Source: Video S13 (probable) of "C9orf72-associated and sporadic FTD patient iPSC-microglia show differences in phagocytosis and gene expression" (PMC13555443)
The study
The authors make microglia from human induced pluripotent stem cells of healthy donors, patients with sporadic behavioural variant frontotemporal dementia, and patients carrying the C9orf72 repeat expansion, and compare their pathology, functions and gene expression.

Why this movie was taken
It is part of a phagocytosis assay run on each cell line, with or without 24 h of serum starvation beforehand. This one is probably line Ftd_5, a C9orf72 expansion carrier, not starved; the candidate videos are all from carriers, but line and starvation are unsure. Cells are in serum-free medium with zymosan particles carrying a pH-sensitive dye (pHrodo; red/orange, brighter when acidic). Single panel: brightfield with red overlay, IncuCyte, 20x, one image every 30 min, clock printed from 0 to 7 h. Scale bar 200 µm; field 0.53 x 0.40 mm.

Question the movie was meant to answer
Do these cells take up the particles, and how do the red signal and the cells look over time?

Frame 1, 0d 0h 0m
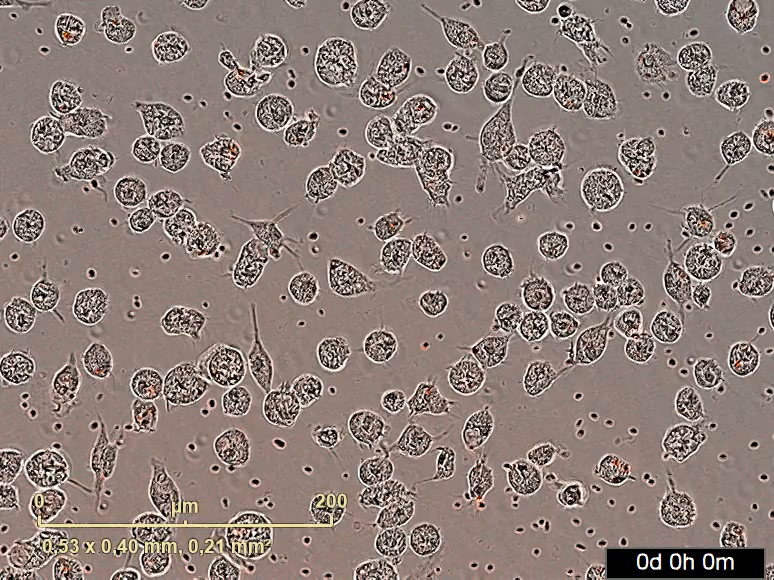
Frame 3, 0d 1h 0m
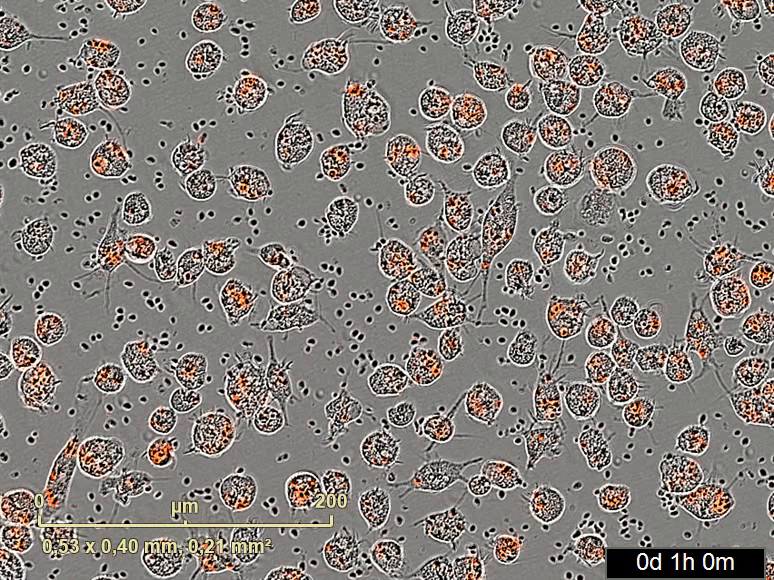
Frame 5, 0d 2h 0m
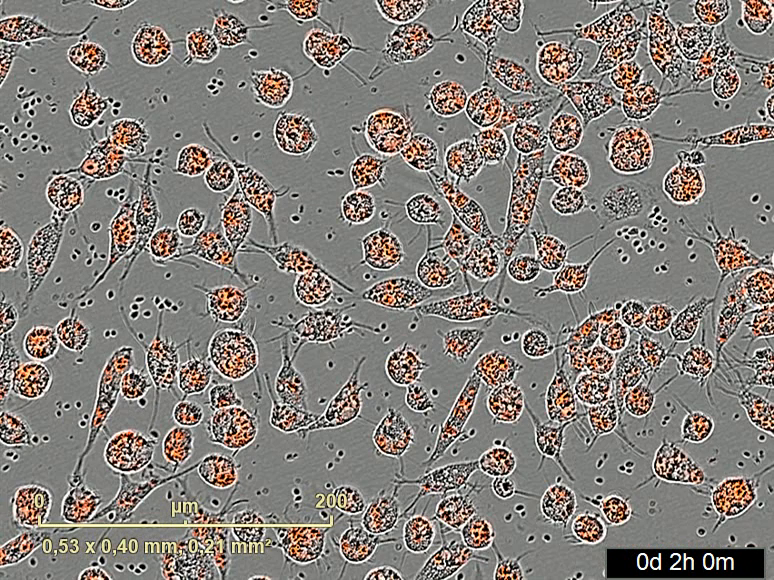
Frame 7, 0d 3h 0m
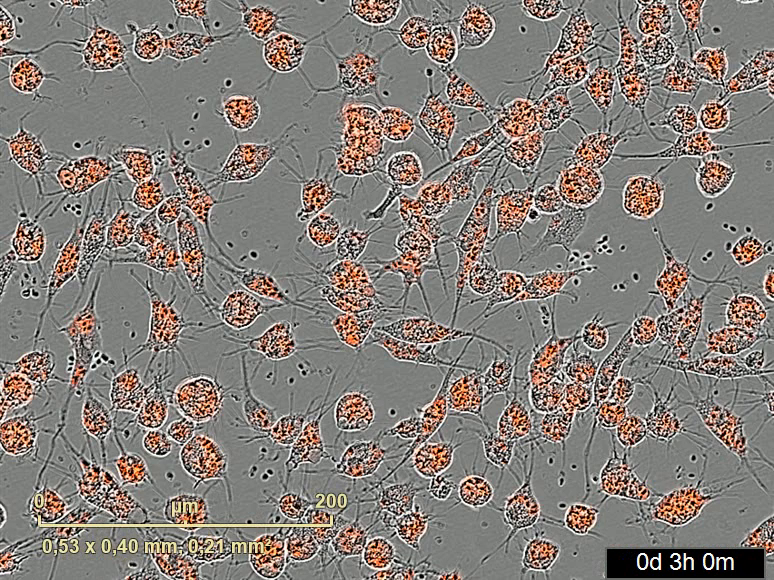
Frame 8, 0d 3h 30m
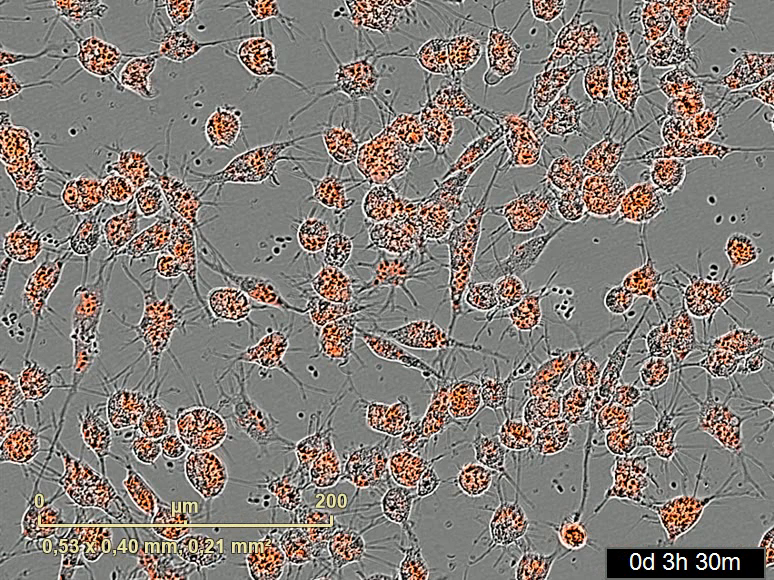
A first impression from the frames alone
PHrodo spots may multiply beyond the number of particles eaten. Seen: at 30 min free particles are plentiful, but only a few per cell, and signal sits in one or a few patches. By 2-3 h most cell bodies hold many small spots. Signal area grows by about half from 2 to 3 h, when few free particles are left to eat. Inference: one meal may become many acid compartments through phagosome fission or tubulation, or labelled wall fragments may pass to existing lysosomes. Phagolysosome resolution of this kind is known in macrophages. Alternatives: delayed acidification of prey already inside, particles landing directly on cells, and overlay on granular brightfield breaking one signal into apparent spots. I made no per-cell count.

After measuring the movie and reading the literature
Red spots need no splitting of eaten particles
Microglia fed acid-sensing yeast particles seem to fill with many small red spots, but in this movie the spots that can be told apart stay fewer than the particles estimated to be in or on the cells, so there is no need to suppose that one meal becomes many.

What cannot be tested comes first: there is no raw red channel, no second label and no reliable tracking of single cells at 30 min intervals. Splitting of phagosomes is therefore not observed or excluded; the question is whether the movie needs it.

Microglia were fed zymosan (yeast-wall particles) with a dye that brightens in acid. The first reader saw a few red patches at 30 min become many spots by 2-3 h and suggested that one meal may become many acid compartments. The spread of red is real, and its area rises 54% from 2 to 3 h, or 45% after correcting for the overlay.

Part of the speckle comes from display. Red is weakened over black and nearly lost over white in the brightfield image. Real cell texture about doubles the objects in a smooth red layer, though real spots are more numerous still.

Prey is also sufficient. Estimated particles in or on cells number 613 at 2 h and 685 at 3 h in this movie, against 428 and 476 distinct red maxima, 0.70 and 0.69 per particle; both rise about 12%. The count responds to splitting: planting two pieces per particle raises maxima from 429 to 597. At 3 h the real 476 is below a one-object-per-particle model (535) and far from a two-piece model (730), and red area matches (13.8 vs 13.7%).

Not every result agrees. In the healthy-control movie mmc3 the ratio is 1.03-1.07 from 2 h on. With fine smoothing, 4 of 6 movies lie between the two models at 3 h; with coarser smoothing all 6 lie below the one-object model. An earlier balance that ignored particles already on cells gave ratios above 1 in 3 of 6. Free particles in clusters are undercounted, the model's blur and brightness were set by hand, and the counter saturates in crowded cells.

A better lead is delay. At 1 h, red area is below what the particles in or on cells would give if all were red, in 6 of 6 movies (4.7 vs 10.1% here); by 3 h it has caught up here. Slow acidification or slow engulfment would both do this. The paper's Fig. 6 likewise shows intensity climbing to 7 h after area bends over.

The nearest paper opened counts each pHrodo spot as one bead. What remains here is a rough check of that habit, not a new process.

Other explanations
1. Fission, tubulation or fragment transfer: about 15% as a visible contributor. For: 1 px maxima above the one-object model in 4 of 6 movies at 3 h; ratio above 1 in mmc3. Against: 1.5 px maxima below it in 6 of 6; both below in the main movie; area per maximum rises from 0.5 to 7 h in 6 of 6 (36 to 95 um2 in the main movie), although tripling objects at full brightness also gives a high value (80 um2), so this last point is weak. Not excluded below the resolution of the movie.

2. Delayed acidification: likely a large part of the rise. Main movie at 1 h: real area 4.7% vs 10.1% expected if every in/on-cell particle were red; by 3 h 13.8 vs 13.7%. Real area at 1 h is below the model in 6 of 6. Paper Fig. 6: area bends over by about 3 h while intensity climbs to 7 h. Delayed engulfment of particles resting on cells would look the same.

3. Direct landing on cells: very likely contributes. Cells cover 42-50% of the field as particles settle; 343 free are counted at 0.5 h where 776 are expected over the full field. Inferred, not watched.

4. Overlay making spots: shown to about double the objects of a smooth layer, not to explain all of them.

5. Crowding and cell clustering lower the count: 1500 planted spots gave about 740 maxima, so the fall in maxima late is not evidence against fission.

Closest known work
PMC10121169 (opened in passages) is nearest: C9orf72 iPSC microglia with pHrodo zymosan imaged every 15 min, spots divided by nuclei and plotted as beads/cell, so one spot is taken as one particle. It differs in dose (0.5 mg/ml) and in finding reduced uptake in carriers. Left over here: only a rough check that spots do not clearly exceed particles, which is a method note, not new biology.
PMC13555443 (source, opened): same rise in red area and intensity; no spot number.
PMC10279871 (opened in passages): C9orf72 iPSC microglia with labelled synaptosomes and amyloid; intensity, not spot number.
PMC7946854 (opened in passages): phagosome-lysosome fusion review; passages found do not describe zymosan phagosomes splitting.
PMC10023159 (abstract only): a large phagosome broken into many small vesicles in C. elegans; same idea, different cell and cargo.
Searches for phagosome resolution did not return the primary macrophage papers recalled from memory.

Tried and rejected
The first report said spots never outnumber particles (0 of 6), using 1.5 px smoothing and peak free stock; with 1 px smoothing this fails in mmc3, so it was withdrawn. The earlier one-object model used only loss from the free pool and left out particles already in or on cells; replaced in a check. Rising area per maximum was used as strong evidence against splitting; the planted control shows it is weak if pieces stay bright. A first cell mask swallowed clusters; stricter masks still undercount them. Cell counting by distance peaks failed once cells clumped. A calibration with small dim spots did not match real red area. A first run of the positive control returned nothing and was rerun smaller. Frame 16 nearly repeats frame 15 (difference 1.6 against about 50).

